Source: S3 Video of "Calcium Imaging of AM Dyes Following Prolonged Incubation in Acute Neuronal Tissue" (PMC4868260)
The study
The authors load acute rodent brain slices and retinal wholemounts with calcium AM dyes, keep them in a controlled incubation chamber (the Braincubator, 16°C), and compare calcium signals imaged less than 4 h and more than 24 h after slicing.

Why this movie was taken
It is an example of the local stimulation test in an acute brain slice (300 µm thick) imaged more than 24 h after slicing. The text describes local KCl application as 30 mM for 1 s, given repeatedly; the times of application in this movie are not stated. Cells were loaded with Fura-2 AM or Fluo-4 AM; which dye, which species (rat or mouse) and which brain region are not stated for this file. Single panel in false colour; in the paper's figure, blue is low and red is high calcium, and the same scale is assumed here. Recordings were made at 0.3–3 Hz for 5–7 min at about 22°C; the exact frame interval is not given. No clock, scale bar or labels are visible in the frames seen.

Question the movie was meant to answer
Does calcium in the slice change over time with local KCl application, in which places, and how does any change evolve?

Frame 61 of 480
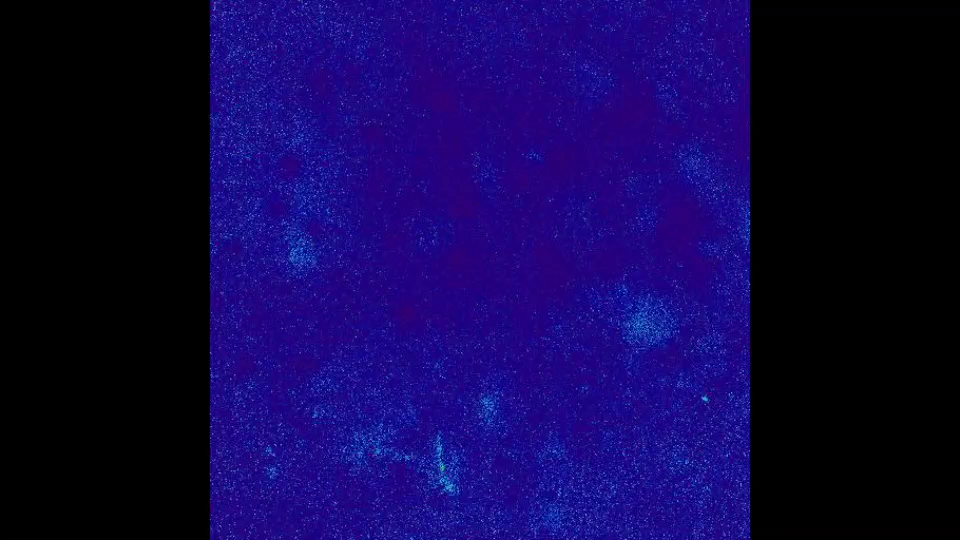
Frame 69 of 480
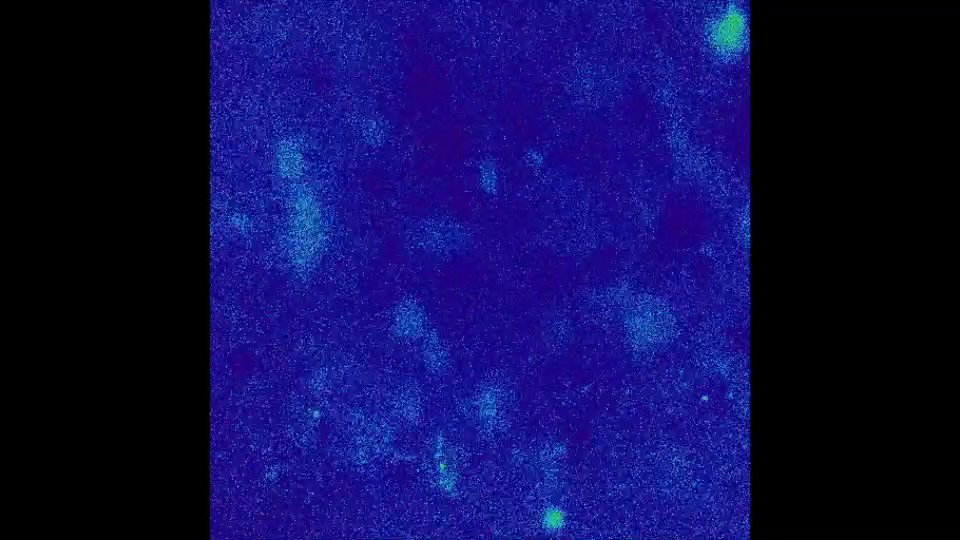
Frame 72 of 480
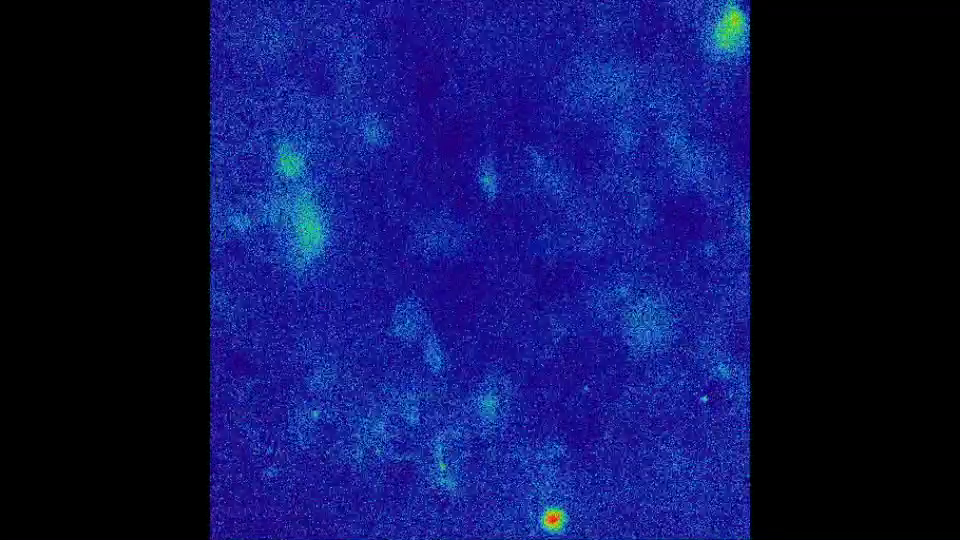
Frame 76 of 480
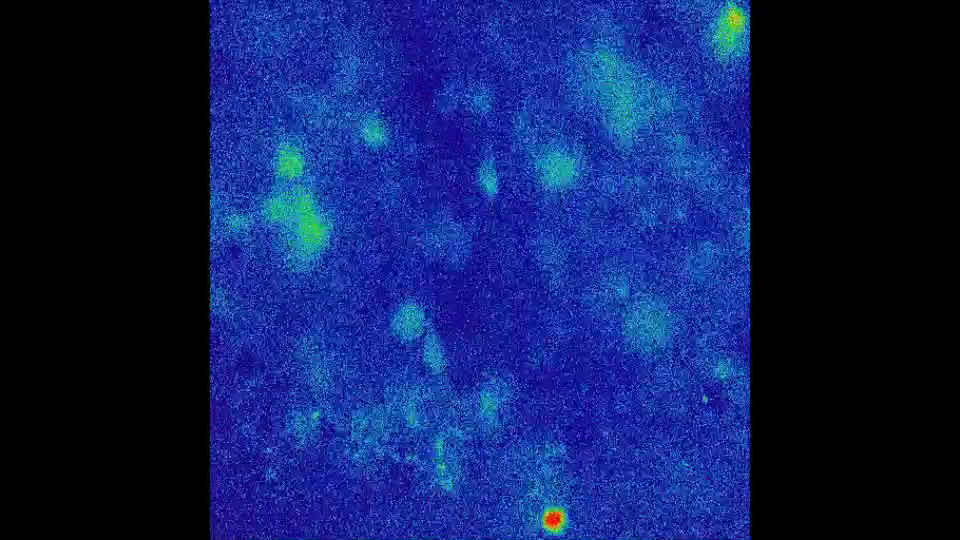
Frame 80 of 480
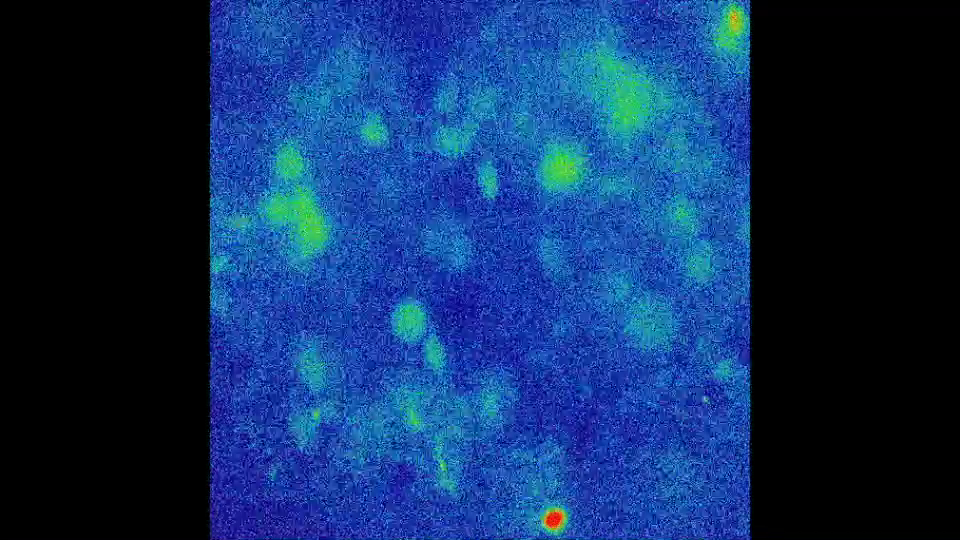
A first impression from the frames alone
Dark-resting cells drop abruptly while the neuropil is still at or near its peak, then several fire again as it falls. Frames: the rounded soma is among the strongest signals at 83 but is darker than the neuropil by 96, when the neuropil peaks. The notes time its drop to frame 91, the upper-central soma's to 94 and a lower-left cell's to 97. Several of them rise again over about 100-110, just as the neuropil begins to fall, and the triangular cell drops in that window. Established: strong depolarisation can inactivate sodium and calcium channels, and firing can resume when extracellular potassium falls. Inference: these cells may enter depolarisation block near the potassium peak and fire again on leaving it, so the drop would mark the end of calcium entry, not the end of the stimulus. Alternatives are a calcium-activated potassium current, synaptic inhibition, or independent brief bursts riding on out-of-focus light.

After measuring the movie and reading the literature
Some neurons go quiet mid-stimulus, then burst again
After a potassium puff, about 4 of 33 cells in one brain slice lose much of their calcium signal while the surrounding tissue is at its brightest and then flare up once more about 7-17 frames later; calcium imaging alone cannot say whether they were jammed by too much depolarisation, inhibited, or simply between two bursts.

No test here can fix the mechanism: it would need membrane voltage, extracellular potassium or drugs, and none exists. What can be settled is what the cells do.

A one-second potassium puff should depolarise neurons and load them with calcium. The tissue brightens from about frame 65, peaks near frame 95, fades over some 100 frames, and does so again from frame 274. A few cells do not follow it. The rounded soma goes from 301 units at frame 83 to 111 at frame 94, then 196 at frame 107. The upper-central soma goes 240, 97, 238, 65; the lower-left cell 282, 125, 172. These swings are in unsubtracted traces, exceed anything in quiet periods and are not movement. The first reader's drop times are right to about one frame. It is a minority: 4 of 33 sites by one rule, only one of them strongly. The triangular cell drops at frames 105-110 but does not fire again in that window.

Depolarisation block is a sensible idea. KCl puffs in cortical slices give spikes on the rise, then about twelve seconds near -19 mV (PMC10408042). The gaps bracket the tissue peak in six of six measured cells. My own first argument against block, that calcium fell as fast as after any burst, failed on re-measurement: the first fall is slower than the second in four of four cells, as lingering calcium entry, or simply a larger load, would give.

Other results do not favour block. The first cell to drop is not the last to return (six cells, p 0.62). The second puff brings the tissue to the same level, yet only the rounded soma dips near the peak. Calcium falls to 12-33% of the first peak, low for a cell still strongly depolarised. None is decisive, because tissue light is only a stand-in for potassium.

The alternative is that these cells fire in bursts: a long first burst ends and a second follows at frames 101-108. Lone bursts at frames 153-197 and 343 show such cells can burst without a block. That the second bursts are a shared network event is not shown (p 0.18). I put bursts at 0.4 and block at 0.3, a narrow lead.

The glutamate movie shows no such dips (0 of 60 site-responses), and there is no second KCl slice movie. The paper's text is silent, though Fig 2E (<4 h) has unremarked double-peaked traces. The behaviour is real, rare and in one slice; each candidate cause is already known.

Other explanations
1. Depolarisation block near the potassium peak, firing again on exit (about 0.3).
For: in 6 of 6 measured cells the drop (f88-96) and second rise (f100-105, half-height) bracket the tissue peak. The first fall is slower than later falls in 4 of 4 cells. In response 2 the rounded soma again dips, at f297, close to the tissue peak. KCl puffs in cortical slices give spikes on the rising phase, then a depolarisation of about 11.7 s near -19 mV (PMC10408042).
Against: the first to drop is not the last to return (six cells, Spearman -0.26, p 0.62; too few to exclude it). Response 2 reaches about the same tissue level (184 vs 186), but only 1 of 33 sites dips near its peak. Calcium falls to 12-33% of peak, low for a cell held near -19 mV (inference). Tissue light is only a stand-in for potassium.

2. Synaptic inhibition, a calcium-activated potassium current, or network re-excitation as the main cause (about 0.2). No data for or against; overlaps with the burst account.

3. Spreading depolarisation (about 0.05). Brightening takes about 25 frames, neighbouring cells ignite one by one, and a full second response follows about 210 frames later.

4. Motion, saturation or display artefact (below 0.03): checks. The 'darker than neuropil' look itself reflects scattered tissue light over a low cell signal; it is not a fall below rest.

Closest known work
Nearest, opened: PMC10408042 (passages). KCl puffs on mouse cortical L2/3 with whole-cell recording; subthreshold puffs give a two-peak depolarisation with spikes on the rise of the first peak, lasting about 11.7 s. Same: local KCl puff, slice, spiking on the rise, two-phase response. Differs: voltage and intrinsic optical signal; the passages read show no single-cell calcium drop and re-firing. What is left as new: only the calcium appearance of it, in 4-5 cells of one slice, with mechanism untested.
PMC12295800 (passages opened): interneurons enter block for about 51 s around the fastest potassium rise, in 4-AP. Differs: patch recording, longer block, different trigger.
PMC7711227 (passages opened): review; 10-15 mM KCl or more silences cultured neurons. Differs: bath treatment of cultures.
PMC8663723 (passages opened): spreading depolarisation with cessation of firing, later afterdischarges. Differs: electrical and intrinsic optical recordings, no KCl puff.
PMC9483764, PMC3416767, PMC11383233: openings only; interneuron block in seizures, bistability at block, potassium-driven bursting models.

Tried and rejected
- 'First fall as fast as later falls': my first-pass argument against block, withdrawn after interpolated timing showed the first fall slower in 4 of 4 paired cells.
- 'Second rises are tighter than drops': not supported (p 0.18, n = 6).
- Threshold ordering: none in six cells (Spearman -0.26, p 0.62). An automated 13-site version gave +0.68, but most extra sites are surround effects of neighbours, so not relied on.
- Drop time against local tissue onset: Spearman 0.79, p 0.06, n = 6, one of four correlations tried; suggestive only.
- Motion, repeated frames: rejected.
- Frames to seconds: not possible; 5-7 min over 480 frames would give 0.6-0.9 s per frame, an assumption.
- The colour conversion failed on the retina movies.

